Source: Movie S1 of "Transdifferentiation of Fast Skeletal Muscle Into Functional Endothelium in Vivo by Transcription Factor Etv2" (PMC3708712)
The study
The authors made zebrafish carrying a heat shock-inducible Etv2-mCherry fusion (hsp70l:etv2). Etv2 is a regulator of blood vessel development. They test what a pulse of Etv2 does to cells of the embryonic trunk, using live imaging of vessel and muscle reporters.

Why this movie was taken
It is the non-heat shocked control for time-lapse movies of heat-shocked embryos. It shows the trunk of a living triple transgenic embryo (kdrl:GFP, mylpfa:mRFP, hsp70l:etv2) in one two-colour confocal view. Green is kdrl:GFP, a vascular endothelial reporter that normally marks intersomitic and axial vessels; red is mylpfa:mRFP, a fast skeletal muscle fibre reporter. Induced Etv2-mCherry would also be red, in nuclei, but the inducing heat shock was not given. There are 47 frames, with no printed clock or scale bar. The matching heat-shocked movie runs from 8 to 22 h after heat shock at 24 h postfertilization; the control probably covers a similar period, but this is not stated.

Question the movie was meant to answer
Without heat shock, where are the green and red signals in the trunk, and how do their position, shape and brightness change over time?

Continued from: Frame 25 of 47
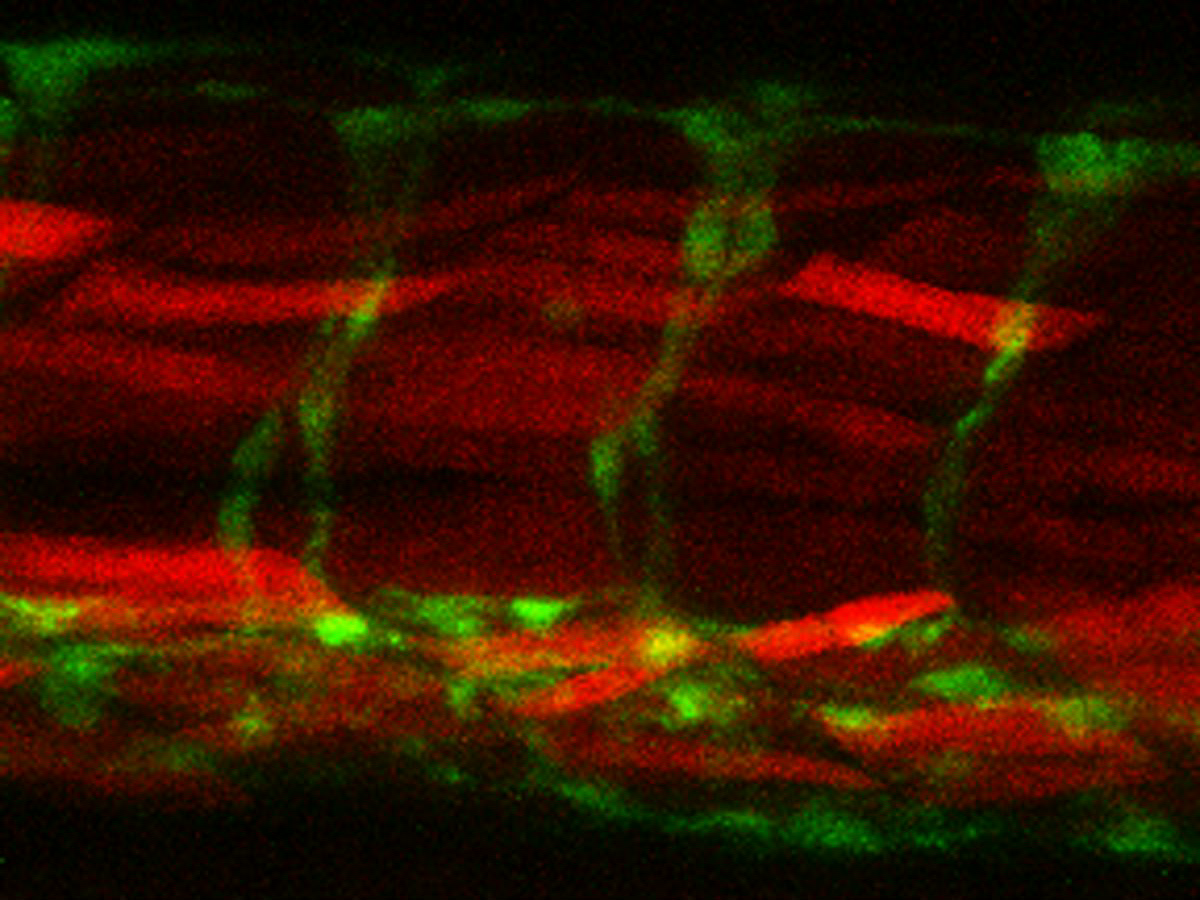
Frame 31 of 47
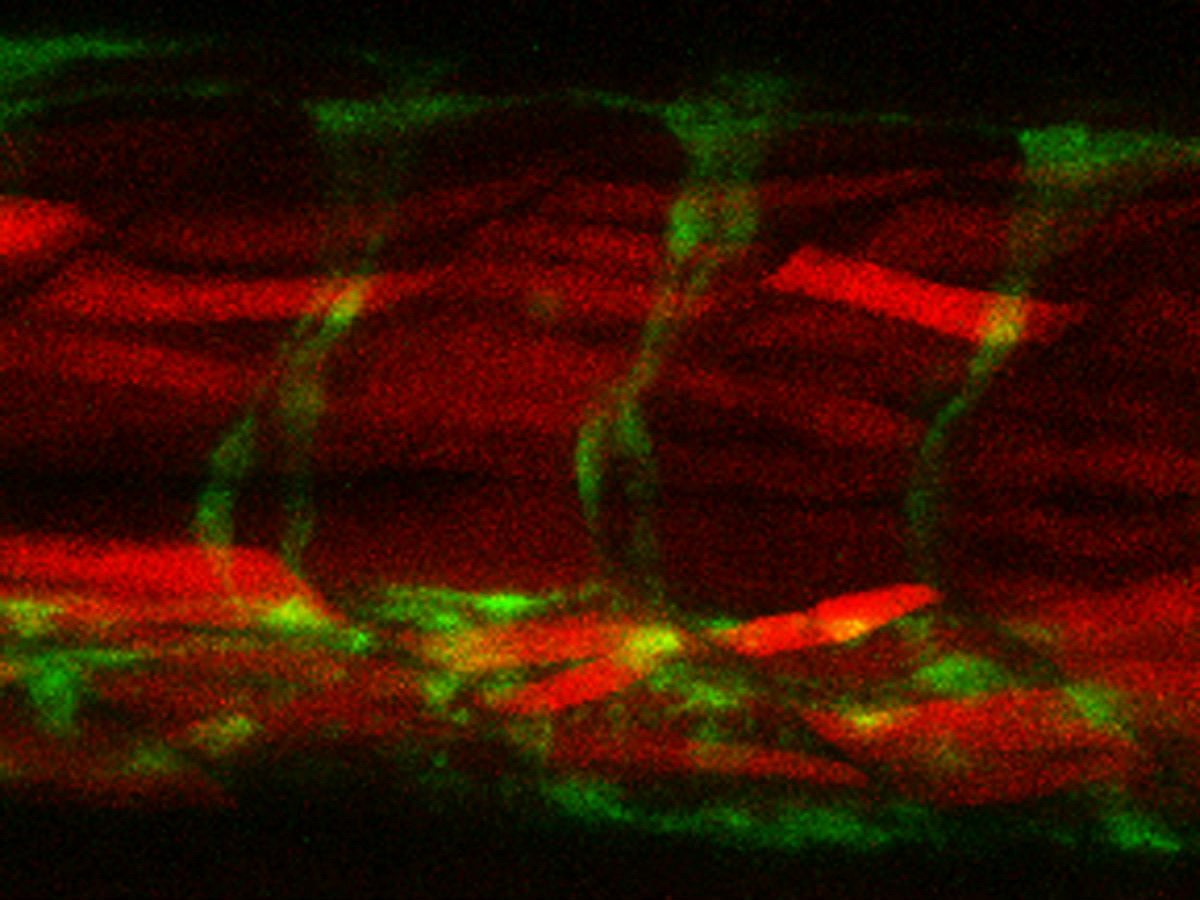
An axial endothelial cell has probably divided where the second pair meets the aorta, while dorsal cells flatten along the anastomosis. The aortic-base cell is still compact and bright in frame 26, stretches into a slanted bar in frame 27 and splits into two patches along the same slant in frame 28. The two remain apart to frame 31, which fits division, although spreading or a depth change is not excluded.

The fourth segment's dorsal cell, compact at frame 25, extends along the vessel axis, and the second pair's junction merges with the neighbouring patch into a longer bridge. The cells are probably spreading over each other to lengthen their contacts, as needed for a continuous tube, though no channel is visible there.

In the third pair, the lower cell elongates along its stalk, and both stalks can be followed down to the axial vessels. The nearer upper cell stays filled, with no hollow centre.

The mylpfa:mRFP fibres keep their shape and gain no kdrl:GFP, drifting along the body axis together with the vessels. Their brightness has levelled off.

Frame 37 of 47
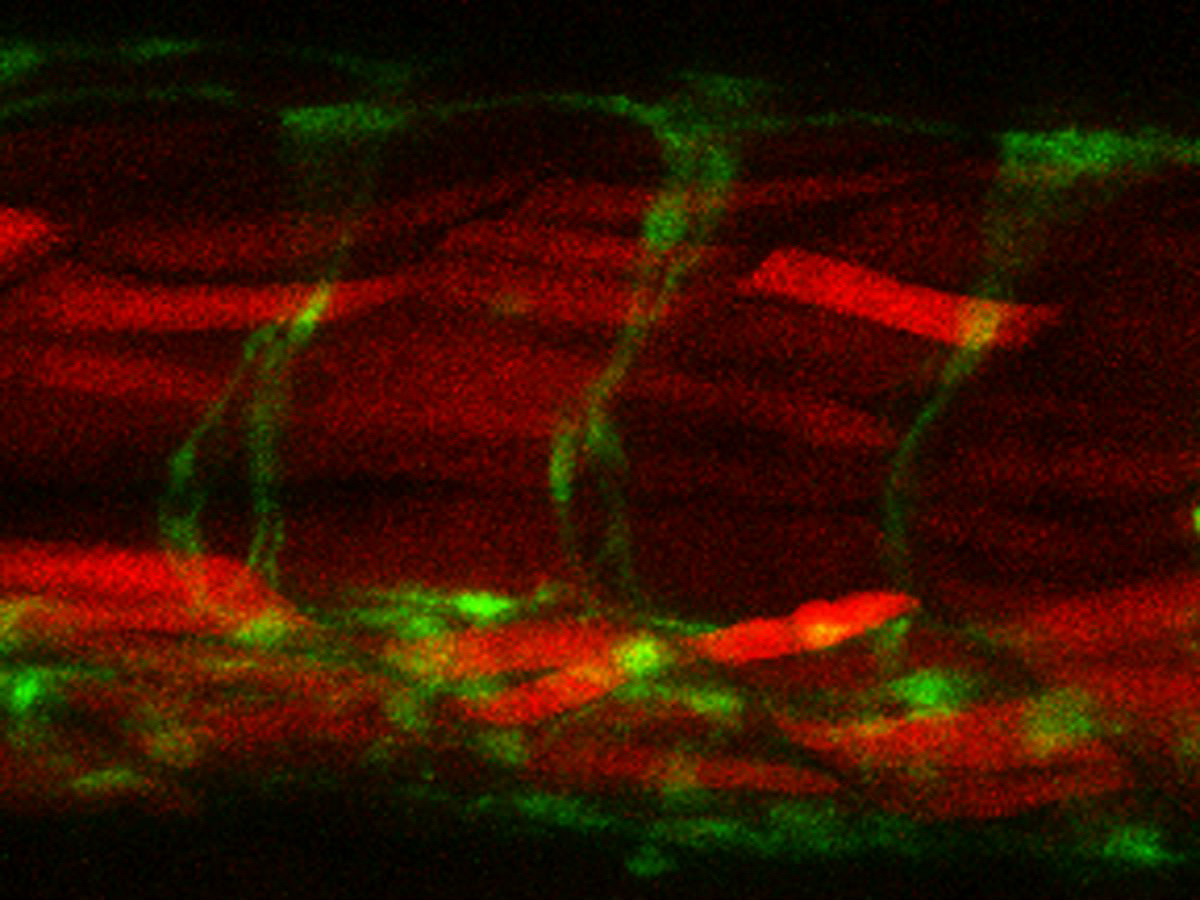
The intersomitic vessels may now be starting to hollow out. In the second pair, the lower part of one stalk resolves into two parallel kdrl:GFP edges around a darker core, and keeps them in every frame from 33 to 37. Its partner's formerly filled lower cell body also now shows a pale centre. Paired walls that persist along a stretch of vessel fit an opening lumen better than isolated dark spots would, but two overlapping endothelial cells could look the same, and no flow is visible to prove a channel.

In the third pair, the upper cells no longer sit side by side: one becomes a compact body while its partner's signal lies higher, near the anastomosis. This is probably rearrangement along the intact stalk. The second pair's dorsal cell draws back into a shorter bar, so its spreading was partly reversible, yet a fine bridge still links the segments.

The mylpfa:mRFP fibres remain intact. The GFP spot at one fibre's end looks like a separate rounded cell, and the fibre itself gains none.

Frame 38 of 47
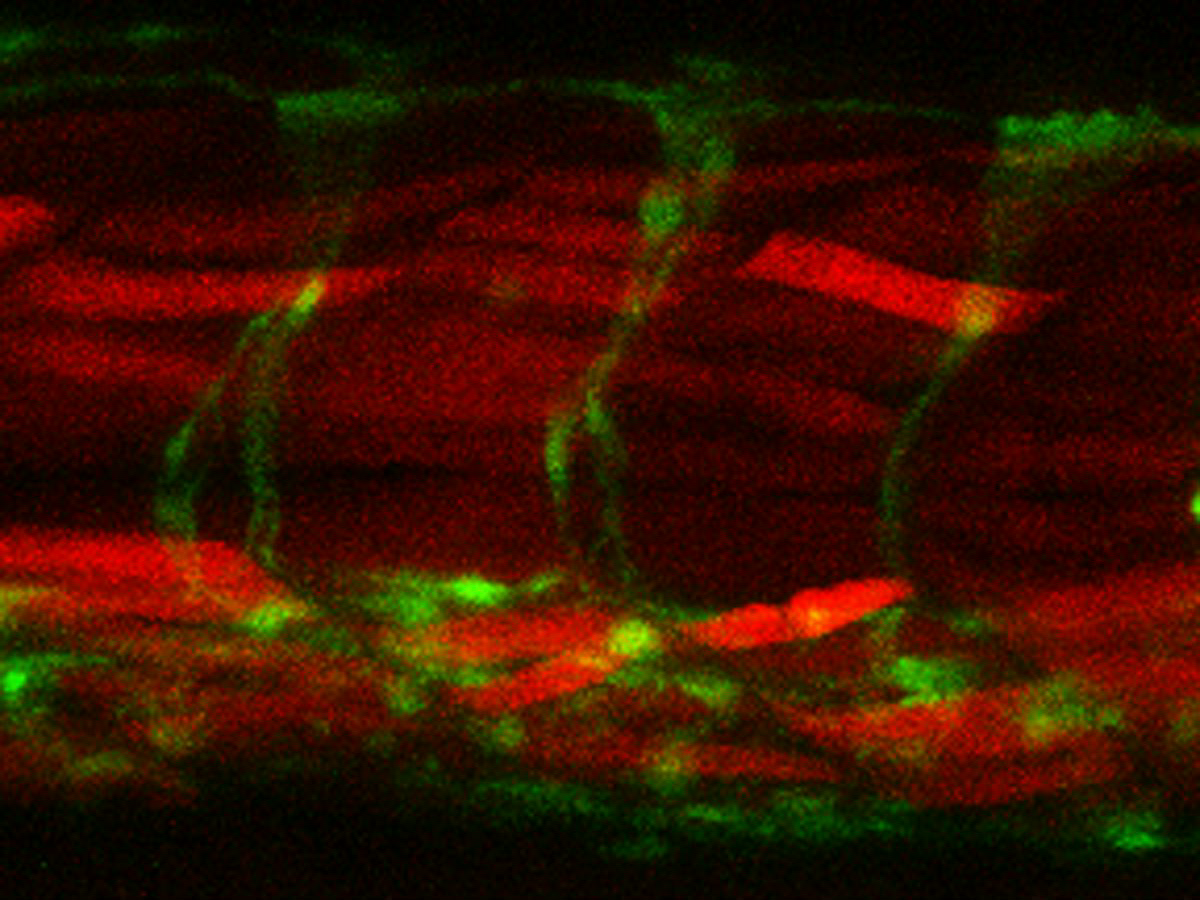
The vascular network keeps its connections over this interval, and vessels and fibres move slightly dorsally together, again a rigid shift of the specimen or stage and not endothelial migration. In the second pair, the lower part of one stalk still shows paired kdrl:GFP edges with a darker core between them, which keeps an opening lumen the likely reading, though two overlapping cells remain possible.

In the third pair, the compact upper cell becomes rounder while staying on its stalk. Rounding can precede mitosis, but earlier rounding in this pair ended without division, and no daughters are visible. At the base of the same pair, one stalk now meets the axial vessels through a faint fork. The axial endothelial cell below the fourth segment spreads into a more irregular patch, probably ordinary shape change or a shift in depth.

The mylpfa:mRFP fibres persist. The notched ventral one may be two overlapping fibres, and the GFP spot near its end remains a separate rounded body, so there is still no sign of muscle turning endothelial.

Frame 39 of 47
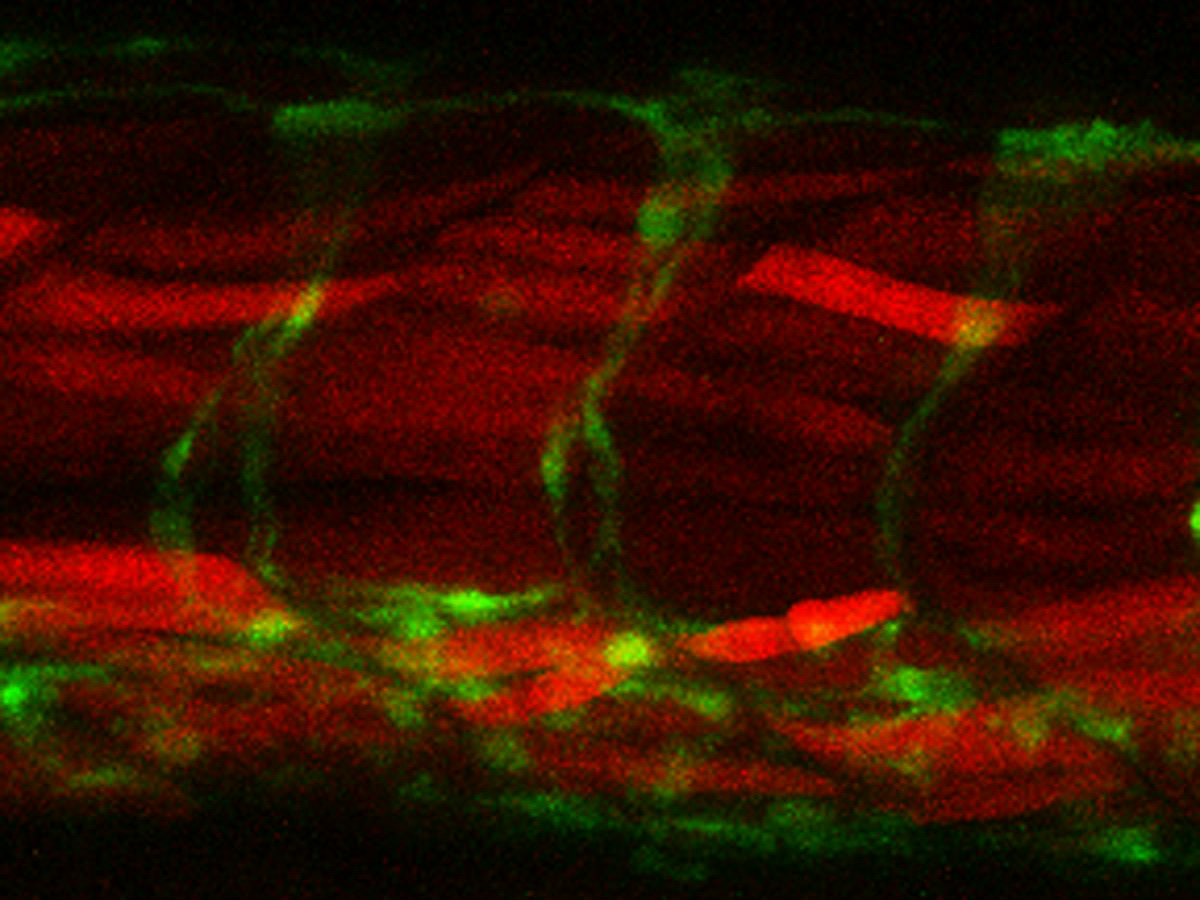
The intersomitic network holds its connections, and the cells within it only adjust their shape. The whole field settles back ventrally, vessels and fibres together. In the third pair, the compact upper cell stays single and as round as before; without daughters, its rounding is not evidence of mitosis. On the stalk below, kdrl:GFP extends further down one branch as a tapered body, probably an endothelial cell spreading along its neighbour, although a small depth change could also reveal more of it.

The second pair's lower stalk keeps its two kdrl:GFP edges around a darker core, so the possible lumen has not collapsed, but without flow it remains unproven. Between the second and third pairs, an axial endothelial cell looks thinner and longer along the body axis, which fits spreading within the vessel wall.

The notched ventral mylpfa:mRFP fibre keeps its two lobes, still consistent with two overlapping fibres. The neighbouring GFP body stays rounded and separate, and no fibre gains kdrl:GFP.

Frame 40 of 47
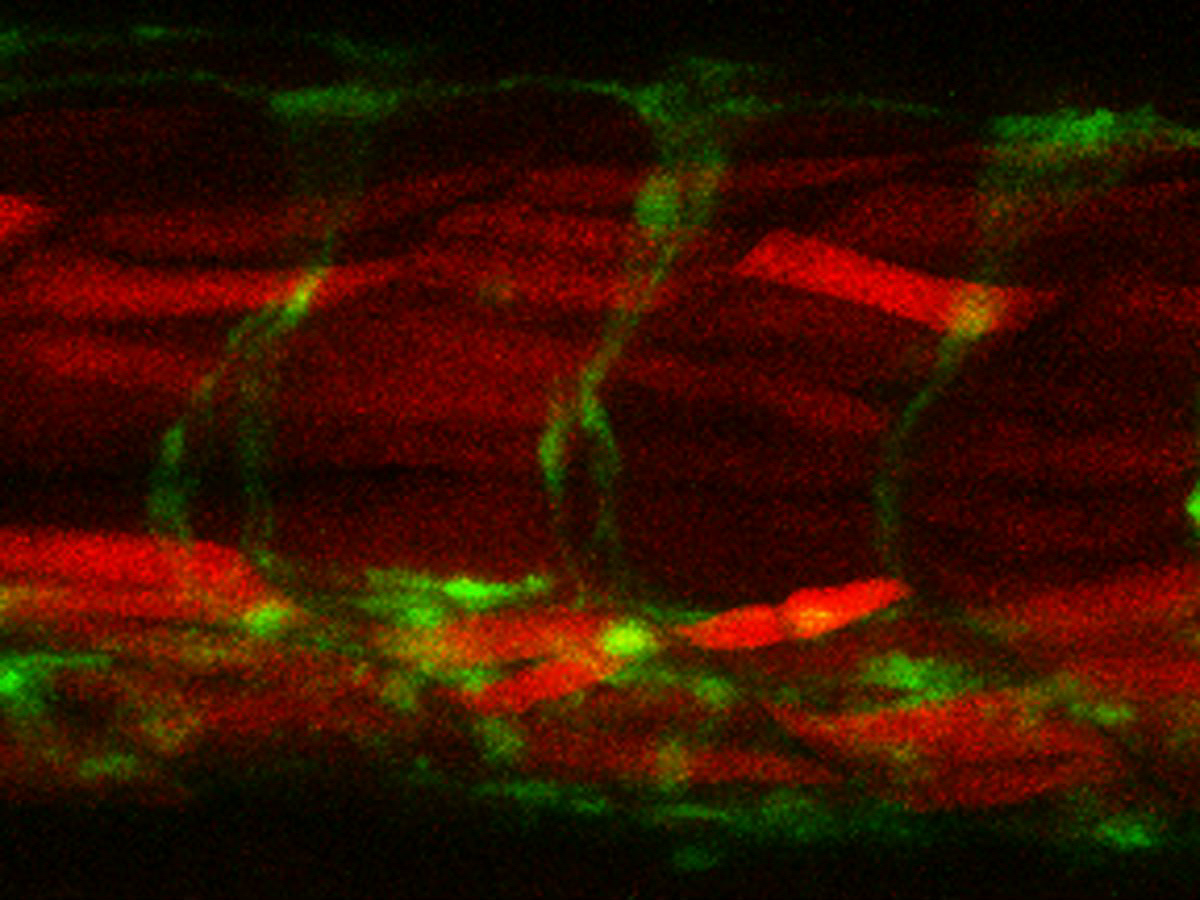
The vascular network keeps its layout over this interval, and its endothelial cells make only small shape changes. Vessels and fibres move dorsally together again, another rigid shift and not migration along the somite boundaries.

In the second pair, the lower cell body on one stalk joins more evenly with the kdrl:GFP below it. The endothelial cell is probably spreading along the vessel, although a slight depth change could give the same continuity. Its partner stalk still shows two edges around a darker core, consistent with a lumen that stays open. The third pair's upper cell becomes slightly longer along its stalk and stays single, which gives mitosis no support.

The notched ventral mylpfa:mRFP fibre keeps both lobes. A small patch of mixed signal on one lobe was already present in the previous frame and does not spread, so it is probably axial endothelium overlapping in depth. The uninduced muscle still shows no sign of switching on kdrl:GFP.

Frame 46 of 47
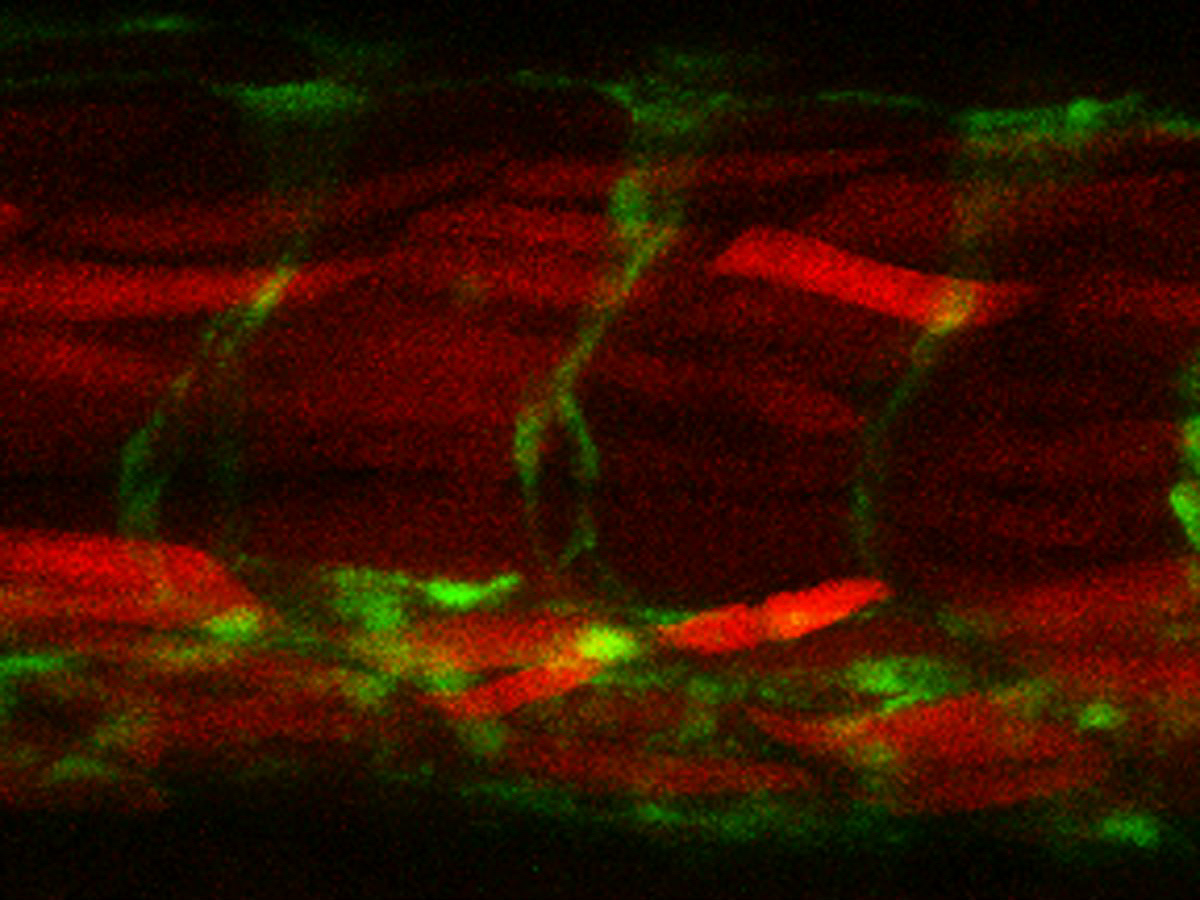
The endothelial cells keep rearranging within an already connected network, without a clear division. In the third pair, the compact upper cell stays single and fairly round to about frame 43, then narrows along its stalk by frame 46, while its partner's body slides back toward the aorta beside and below it. The rounding therefore led to no visible mitosis. At this stalk's base, the fork becomes distinct as two short arms toward the axial vessels. In other zebrafish, secondary sprouts leave the cardinal vein from about 30–32 hours postfertilization and some join intersomitic vessels (PMC6737902), but no sprout is seen growing in here, so focus or cell shape is equally possible.

In the second pair, the stalk with paired edges brightens briefly in frame 41 and keeps its darker core to about frame 44, then fades to roughly half by frame 46 while its partner persists. A change in depth is likelier than regression, and no continuous lumen is resolved. A bright endothelial cell, probably of the fifth intersomitic vessel, has drifted into view.

Several fibres lose a little mylpfa:mRFP, through depth or bleaching. The mixed patch on the notched fibre weakens, supporting overlap, while the rounded GFP body at its neighbour's end grows brighter without spreading into the fibre.

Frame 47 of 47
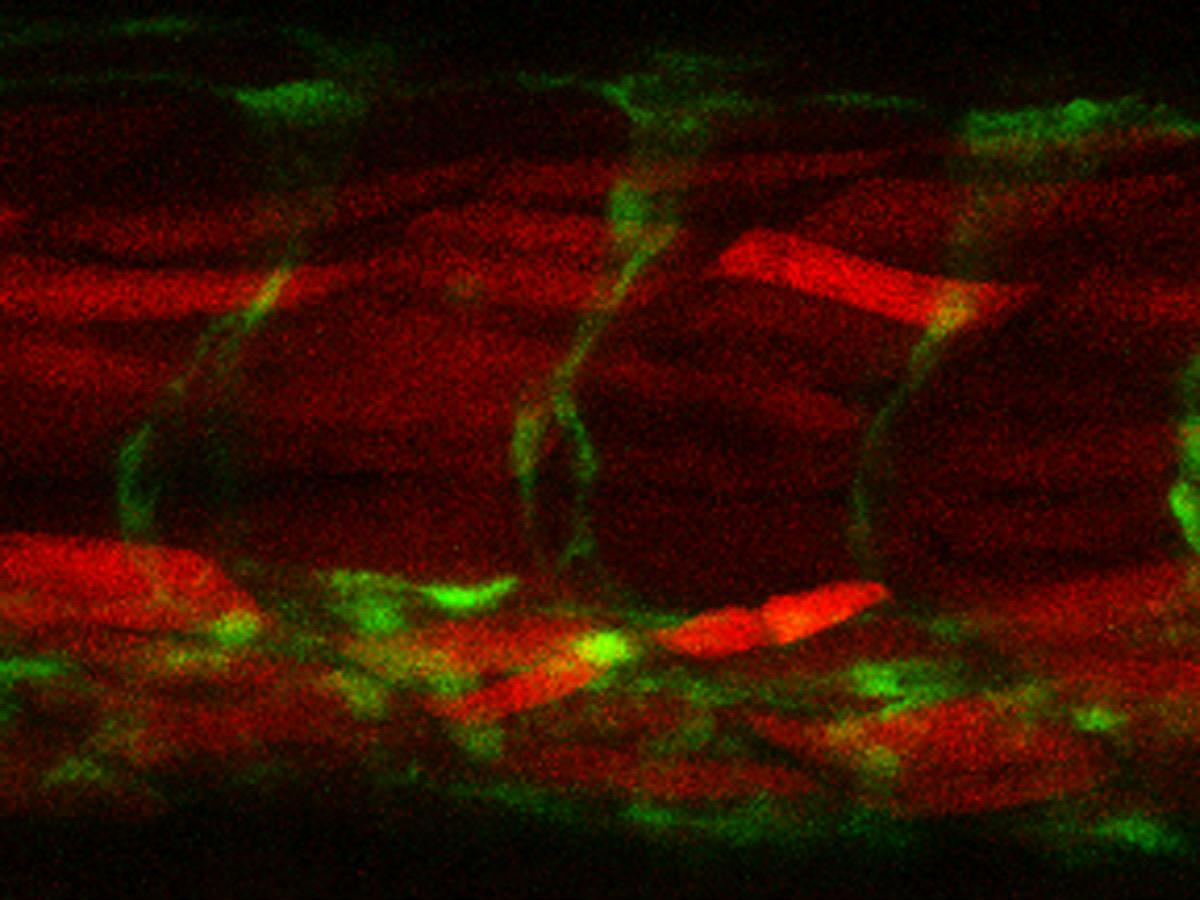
The network holds its layout in this last interval, with no new sprout or division and no muscle fibre gaining kdrl:GFP. The short fork at the base of the third pair's stalk persists, but its arms do not lengthen toward the axial vessels, so a growing venous connection gains no support. The second pair's fainter stalk is now barely detectable while its dorsal junction persists, still more like a depth change than regression. No continuous lumen is resolved.

The mixed patch on the notched mylpfa:mRFP fibre fades further, again favouring overlap with endothelium, and the GFP body at the neighbouring fibre's end stays rounded and distinct.

Across the movie, endothelial cells apparently divided, spread and moved both up and down within connected vessels, while the followed fibres stayed elongated, gained mylpfa:mRFP early and then held most of it, and no nuclear mCherry pattern emerged. Without heat shock, then, the two lineages remain separate, the baseline for judging whether induced Etv2 can redirect muscle.

